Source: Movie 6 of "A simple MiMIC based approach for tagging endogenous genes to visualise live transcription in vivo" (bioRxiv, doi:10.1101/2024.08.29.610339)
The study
The authors make Drosophila stocks that insert MS2 or PP7 stem loops into endogenous genes carrying a MiMIC insertion, using crosses. A fluorescent coat protein binds the loops in new RNA, so transcription can be filmed live in embryos and other tissues.

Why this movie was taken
It tests the system in the adult ovary. It shows the follicle cells, which surround the egg chamber, in a dissected stage eight egg chamber; anterior is to the left. The female is ptc-Gal4/+; UASp-2xMCP2xeGFP/Dad-128xMS2, with 128 MS2 loops in the first coding intron of Dad. Green is the MS2 coat protein fused to eGFP: a bright spot in a nucleus reports a Dad transcription site, and unbound coat protein may give background. Blue marks nuclei, presumably histone-BFP carried with the coat protein transgene. Single panel, confocal, probably a projection of a z-stack. The printed clock runs from 00m00s to 74m14s, about 22 s per frame. Scale bar 20 µm.

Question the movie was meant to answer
Can Dad transcription sites be followed live in follicle cells, and if so, in which cells and how does their signal behave over time?

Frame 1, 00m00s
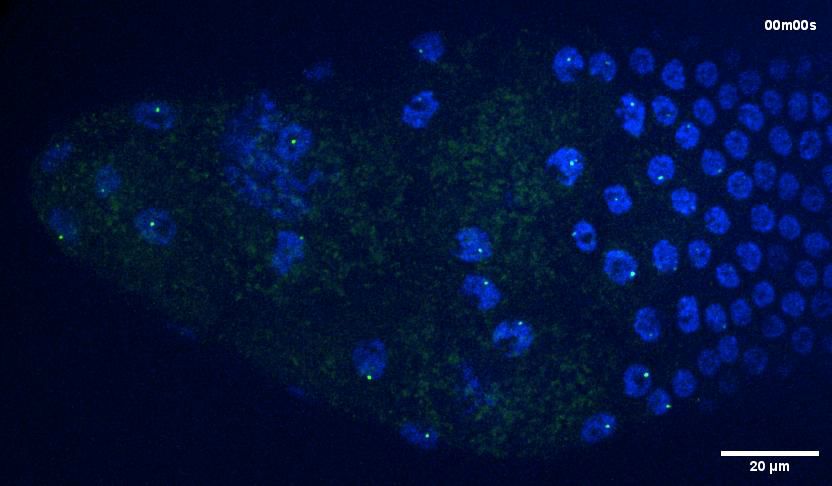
In a stage eight egg chamber, a single-layered follicle epithelium encloses the germline: nurse cells toward the anterior and the oocyte at the posterior. The anterior follicle cells are beginning to flatten over the nurse cells, and their widely spaced nuclei fit this; the posterior cells remain tightly packed. Part of a large, mottled nucleus beneath the anterior layer is probably a nurse cell's.

Dad encodes an inhibitory Smad, induced by BMP (Dpp) signalling and acting back to restrain it. In other studies, anterior follicle cells produce Dpp at about these stages, so Dad transcription should read out the local response. MS2 loops near the gene's 5′ end let coat protein gather on nascent RNA; the movie asks whether this output is steady or bursts.

Dad is already active, and its activity is regional. Most widely spaced anterior nuclei carry one bright spot, as expected from a single tagged allele whose endoreplicated copies probably stay together. Spots become dimmer and rarer within the first few rows of packed cells, and farther posterior nuclei show none clearly. That fits BMP response fading posteriorly, but scarce coat protein there, if ptc-Gal4 drives unevenly, could also hide transcription. One frame cannot reveal bursting.

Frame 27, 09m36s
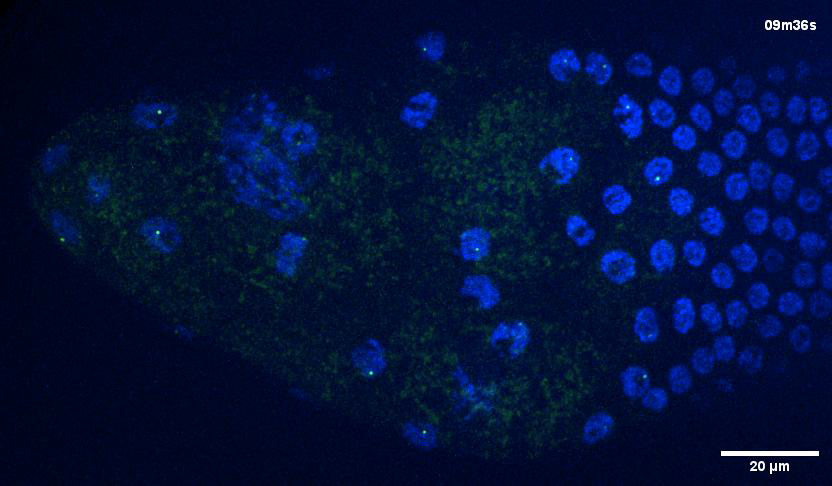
Dad transcription falls across most of the responding domain at once, although each cell differs in timing and depth. By about 10 min the summed MS2 signal has dropped by roughly 40% in the stretched cells and by half in the front rows of the packed epithelium. A large nucleus at the packed front begins with a strong spot, which fades by about 5 min and is lost by about 8 min. A stretched cell farther forward loses its spot on the same schedule, and the cell over the mottled nurse-cell nucleus becomes faint from about 7 min. Weak spots a few rows back also vanish, so the domain's posterior edge retreats. Yet a front-row cell about 20 µm from the lost spot, and several stretched cells, stay active.

Diffuse background and histone signal stay nearly steady, so bleaching and focal drift do not explain the fall. Probably fewer polymerases start, while coat protein leaves with spliced introns and finished transcripts. The shared direction suggests a common input, perhaps weaker BMP signalling or a response to dissection; the unequal depth suggests each allele adds its own timing. Repeated bursting is still unproven.

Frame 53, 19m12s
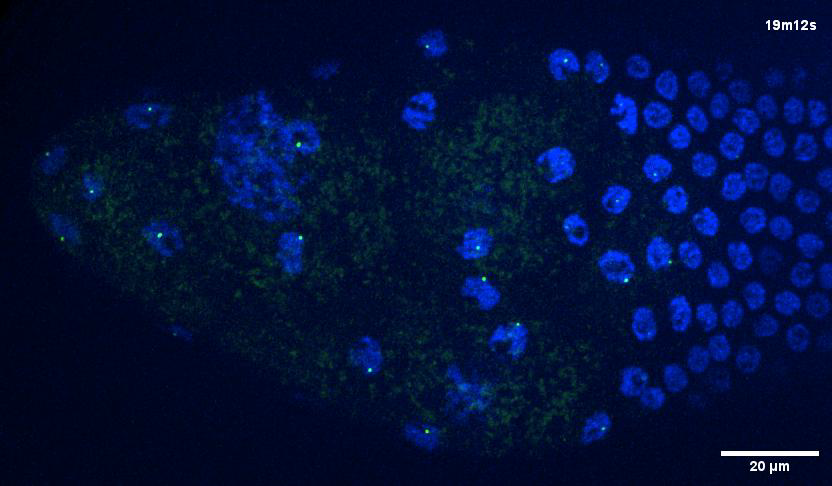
Follicle cells now switch Dad back on, and the stretched cells lead. The anterior cell beside the mottled nurse-cell nucleus, which had become faint, brightens from about 10 min and is strong by 14 min. The large nucleus at the packed front goes from no clear spot to a strong one by about 13 min, and the stretched cell that had fallen silent recovers over the same minutes. Cells at the anterior tip gain or strengthen spots mainly after 15 min, and between about 17 and 19 min most stretched loci brighten together, until their summed MS2 signal exceeds its starting level.

An allele that goes silent and then returns strengthens the case for bursts. The rise over a few minutes probably reflects renewed polymerase loading, with loops accumulating until intron release balances synthesis. Histone signal stays steady and diffuse background does not rise, so refocusing is an unlikely cause.

Recovery is incomplete at the packed edge. Two front-row cells gain spots by 17–19 min, but three others keep fading and two nuclei there stay silent. Farther posterior cells show no clear spots. The common rise suggests a shared input, while the laggards show that each allele responds on its own schedule.

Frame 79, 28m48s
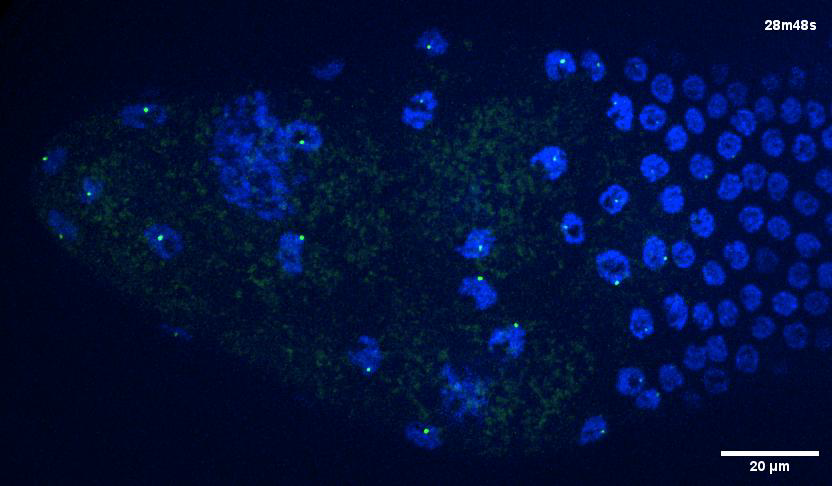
Dad transcription keeps rising in the stretched follicle cells and approaches a plateau: once on, most alleles stay on. Their summed MS2 signal grows by about 40% over this interval, and several loci along the egg chamber's margin and toward the anterior tip roughly double. The large front-row nucleus that switched on by 13 min keeps a strong spot throughout, so its active period already exceeds 15 min. Polymerases are probably loading repeatedly, since spliced or finished transcripts would otherwise carry the coat protein away. The cell beside the mottled nurse-cell nucleus stays active but ends somewhat dimmer.

On and off switching is now concentrated at the edge of the packed epithelium. Two neighbouring cells there lose their spots by about 24 min, while a large nucleus just anterior to them, silent since about 12 min, switches on from about 21 min. A front-row cell near the margin, silent since about 7 min, begins to recover after 22 min, and a stretched cell farther forward gains a clear spot by about 25 min.

Faint spots also appear in a couple of cells slightly farther back, so the posterior limit looks graded. Weaker BMP input could make activity there shorter or sparser, though low coat protein or detection limits could produce the same pattern.

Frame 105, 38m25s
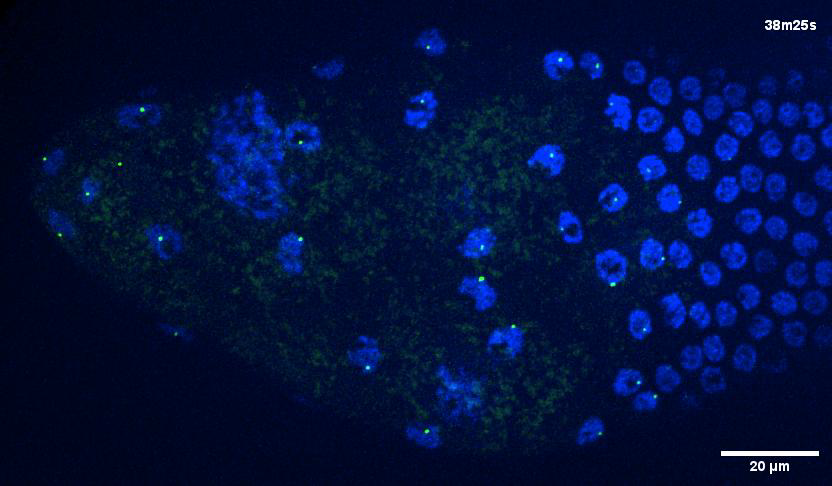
Dad transcription is now catching up in the front rows of the packed epithelium, roughly 10 min after the stretched cells recovered. Stretched cells hold a near-plateau, with some dimming but none going silent. The large front-row nucleus still carries a strong MS2 spot, so its active period now reaches about 25 min. The spot keeps its place at the nucleus's edge, as expected if one locus reloads polymerases rather than releasing a labelled particle.

Several front-row cells strengthen. A cell that had fallen silent near 24 min climbs again from about 29 min and is clearly active by the end, so its pause lasted only minutes. One near the margin, silent for about 15 min earlier, becomes bright. Another doubles its signal between about 29 and 33 min, and a packed cell just behind the front gains a spot from about 32 min. These gains occur while diffuse background slowly falls, which argues against an optical cause.

Cells farther back show at most faint spots. In embryos, BMP sets how often target promoters switch on rather than how long they stay on (PMC7527239). Weaker input here could therefore delay or space out activation at the edge, though BMP activity is not reported in this movie.

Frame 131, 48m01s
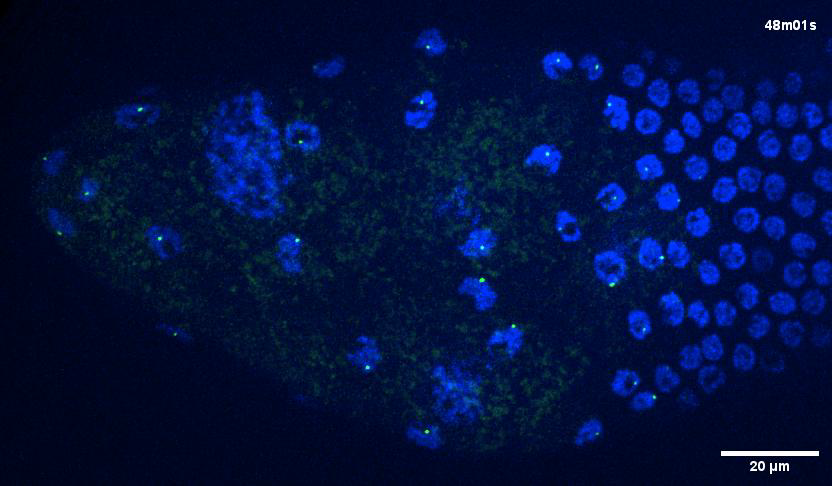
Dad transcription is still on in almost every stretched follicle cell, but output has begun to ebb at the anterior end while the packed front holds steady. One locus at the anterior tip and one at the posterior margin of the stretched domain lose over 40% of their MS2 signal, and other tip cells dim; stretched loci together lose about a sixth. The large front-row nucleus remains strongly active, extending its active period to about 35 min. Labelled introns should leave the gene sooner than that, so new polymerases are probably replacing those that finish, and any pauses are too brief to empty the locus.

Near the packed front, a lobed nucleus strengthens from about 41 min and a packed cell just posterior to the large nucleus brightens by more than half, while other cells there dim without going silent. Such changes suggest that loading rate varies within an active period, rather than simply switching on and off. A nucleus at the egg chamber's margin also gains a spot from about 40 min, although its histone signal is coming into view too, so depth may contribute.

Nurse-cell chromatin starts to show beneath the packed front at about 44 min. Of two faint spots a few rows back, one fades; the responding domain does not spread.

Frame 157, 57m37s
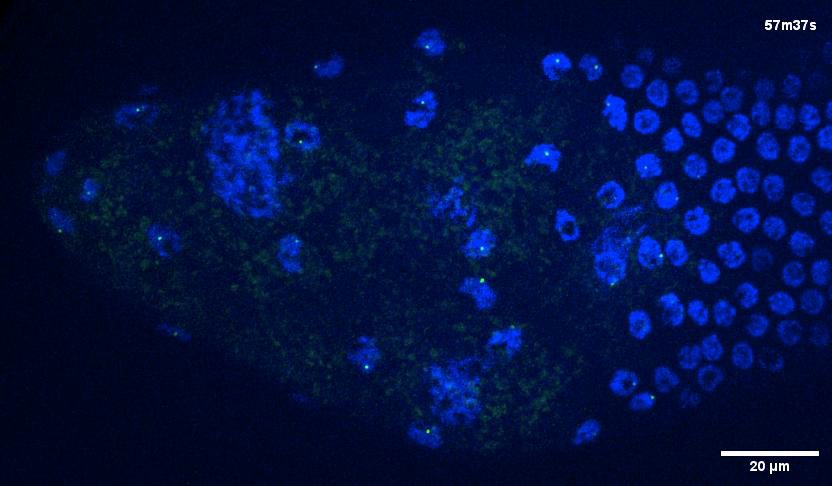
Dad output is now declining in most follicle cells, from the anterior tip to the packed front. Stretched loci together lose about 30% of their MS2 signal and front-row loci about 40%. One front-row cell's spot fades within the first few minutes, and a neighbour weakens until it is barely clear.

At about 56 min, five or more loci scattered from the anterior tip to the front row lose roughly half their signal within about a minute, including a stretched cell just anterior to the packed epithelium. Separate alleles are unlikely to stop loading polymerases and clear introns in such close step, so a shared cause is more likely. Histone signal in these nuclei hardly changes, but a small depth change could still move loci near the edge of the imaged volume.

The slower decline probably does include reduced loading, because diffuse background falls only about 10% and histone signal does not fade overall. Other stretched cells stay bright, and the margin cell that came on at about 40 min keeps its spot. The large front-row nucleus stays active but dimmer as nurse-cell chromatin, now with strands reaching posteriorly, emerges beneath it. The sustained state was therefore not permanent. Farther posterior, no cell gains a lasting spot.

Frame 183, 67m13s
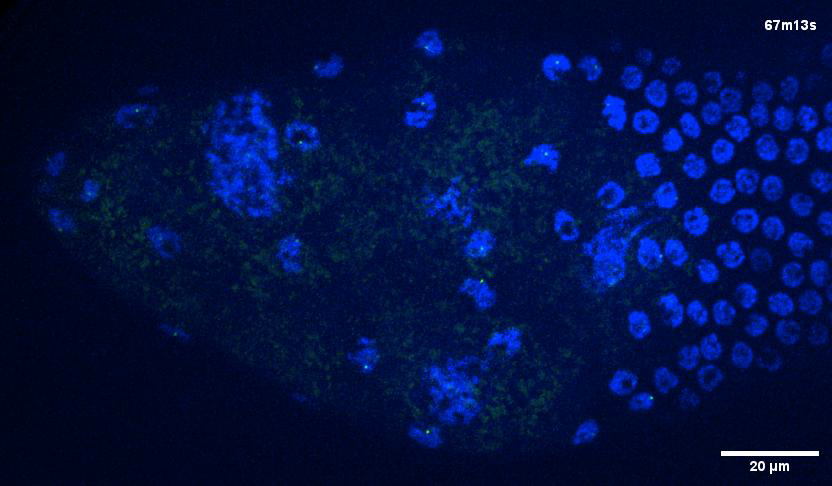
Dad signal keeps falling in many follicle cells together, with no clear new activation, unlike the mixed gains and losses earlier. The large front-row nucleus, active since about 13 min, fades until only a trace of its MS2 spot remains, so its visible active period lasted roughly 50 min. Just posterior to it, a packed cell dims steadily through the interval without going fully silent. Other front-row cells lose weaker spots, the stretched cell just anterior to them falls silent by about 64 min, and one toward the anterior tip fades over several minutes.

Stretched and front-row loci both lose about 40% of their summed signal, while diffuse background falls only about 10–15%. If that background is coat protein, bleaching explains only part of the loss, and polymerase loading is probably declining. Stretched nuclei have also become smaller with brighter histone, as if chromatin were compacting, and nurse-cell chromatin keeps emerging. The dissected tissue may be ageing or stressed; weaker BMP input and depth change remain possible.

Several stretched cells, including those along the egg chamber's margin, keep clear spots, so their alleles are probably still reloading. Farther posterior, cells still show no lasting transcription site.

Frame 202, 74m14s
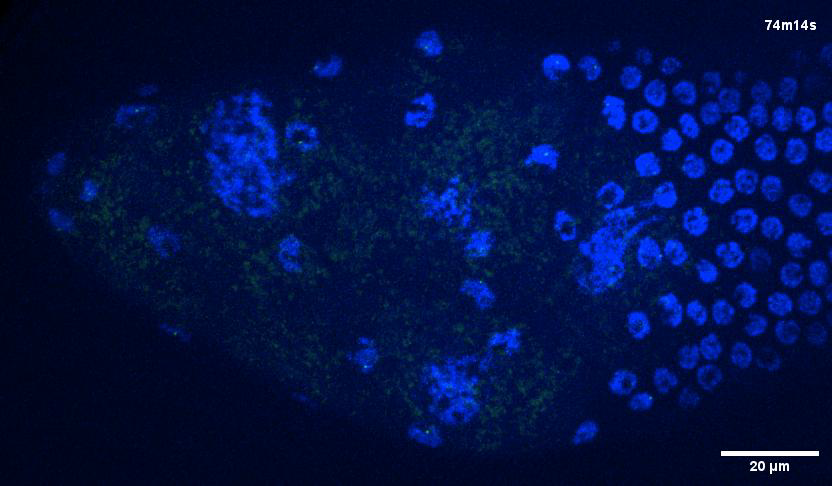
Dad signal keeps weakening across the anterior follicle cells, but not every locus goes silent. The stretched cell with the brightest MS2 spot, at its nuclear edge, has faded gradually; it flickers through this interval and is dimmest at 74 min, though still detectable. That is a slow decline with frame-to-frame noise, so it gives no sign of an allele abruptly stopping. About half of the stretched cells keep clear but dimmer spots, including the one just anterior to the packed epithelium and those along the egg chamber's margin, as do a few packed cells near the front edge. No cell clearly switches on.

Most spots dim together while stretched nuclei stay compact, about a third smaller than at the start, with bright histone. Declining tissue health could therefore explain much of this late fall. Diffuse background falls more slowly than the spots, so bleaching probably contributes less, and depth change cannot be excluded as nurse-cell chromatin stays prominent.

Overall, Dad transcription can be followed live for over an hour in anterior and front-row follicle cells. It falls, recovers and falls again across the domain, while starts and stops differ between neighbours. The posterior silence remains ambiguous without a measure of coat protein there.

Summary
In this stage eight egg chamber, anterior follicle cells stretch over the nurse cells while the posterior ones stay packed. Dad encodes an inhibitory Smad induced by BMP signalling; coat protein binding to new Dad RNA shows when the tagged allele is active.

At 0 min most stretched cells and many cells in the front rows of the packed epithelium are transcribing, matching the region where others find the BMP effector pMad from stage 8 onward (PMC7703951). Output then changes largely in common. It falls to about 60% in stretched cells, and half in front-row cells, by about 10 min, with some alleles silent. Stretched cells recover, reaching about 2.5 times that low by 30 min; front-row cells follow roughly 10 min later (median half-recovery near 28 min, against 18 min). Individual alleles start and stop at different times within these waves. One front-row allele stays visible from about 13 min to the mid-60s. Decline begins at the anterior end by about 45 min and is general after 50 min; by 74 min most loci are dim or undetectable. Bleaching probably explains only part of this, and ageing tissue or depth change may add to it. The active domain never clearly spreads posteriorly.

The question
Partly answered. Dad transcription sites can be followed live for about an hour in stretched follicle cells and front-row cells, as 0, 19m12s and 38m25s show. Activity often lasts tens of minutes. Losses and regains, including alleles silent for minutes and then strong again, support cell-specific switching on top of a shared fall and recovery whose cause is unknown. Steady histone and diffuse signal in the first 10 min rule out bleaching or defocus as the main cause of the first fall. Typical burst length and frequency remain unmeasured, because many active periods overlap the movie's start or the late dimming (57m37s, 74m14s), and gaps may reflect detection limits. Farther posterior cells show no lasting spots, fitting a limited BMP response, but scarce coat protein could also hide transcription. BMP activity itself was not measured.

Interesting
1. Many active Dad loci lie at the edge of the histone signal and hold that place for tens of minutes, clearly at 19m12s and 38m25s. The locus may sit near the nuclear envelope. Confidence is moderate, since projection can mislead; lamin labelling with 3D distance measurements, comparing active and silent alleles, would test it.

2. Stretched-cell nuclei shrink in outline through the movie, from about 31 µm² at 0 min to about 27 µm² by 38m25s and 20 µm² by 74m14s, while histone signal generally brightens; nearby packed nuclei shrink less. The shrinking starts while Dad output is still rising, so it does not simply follow transcription. It could mean reshaping, pressure from nurse cells or stress in culture. Confidence is moderate for the change and low for the cause; measure 3D nuclear volume alongside membrane and viability markers, and in less illuminated samples.

3. Nurse-cell chromatin brightens beneath the epithelium throughout; near the packed front it first shows at about 44 min, with strands extending posteriorly by 57m37s and prominent at 74m14s. The appearance is clear, the cause is not: nuclear movement or deformation, damage, or focal drift. Full z-stacks with germline membrane and nuclear-envelope markers would distinguish these.

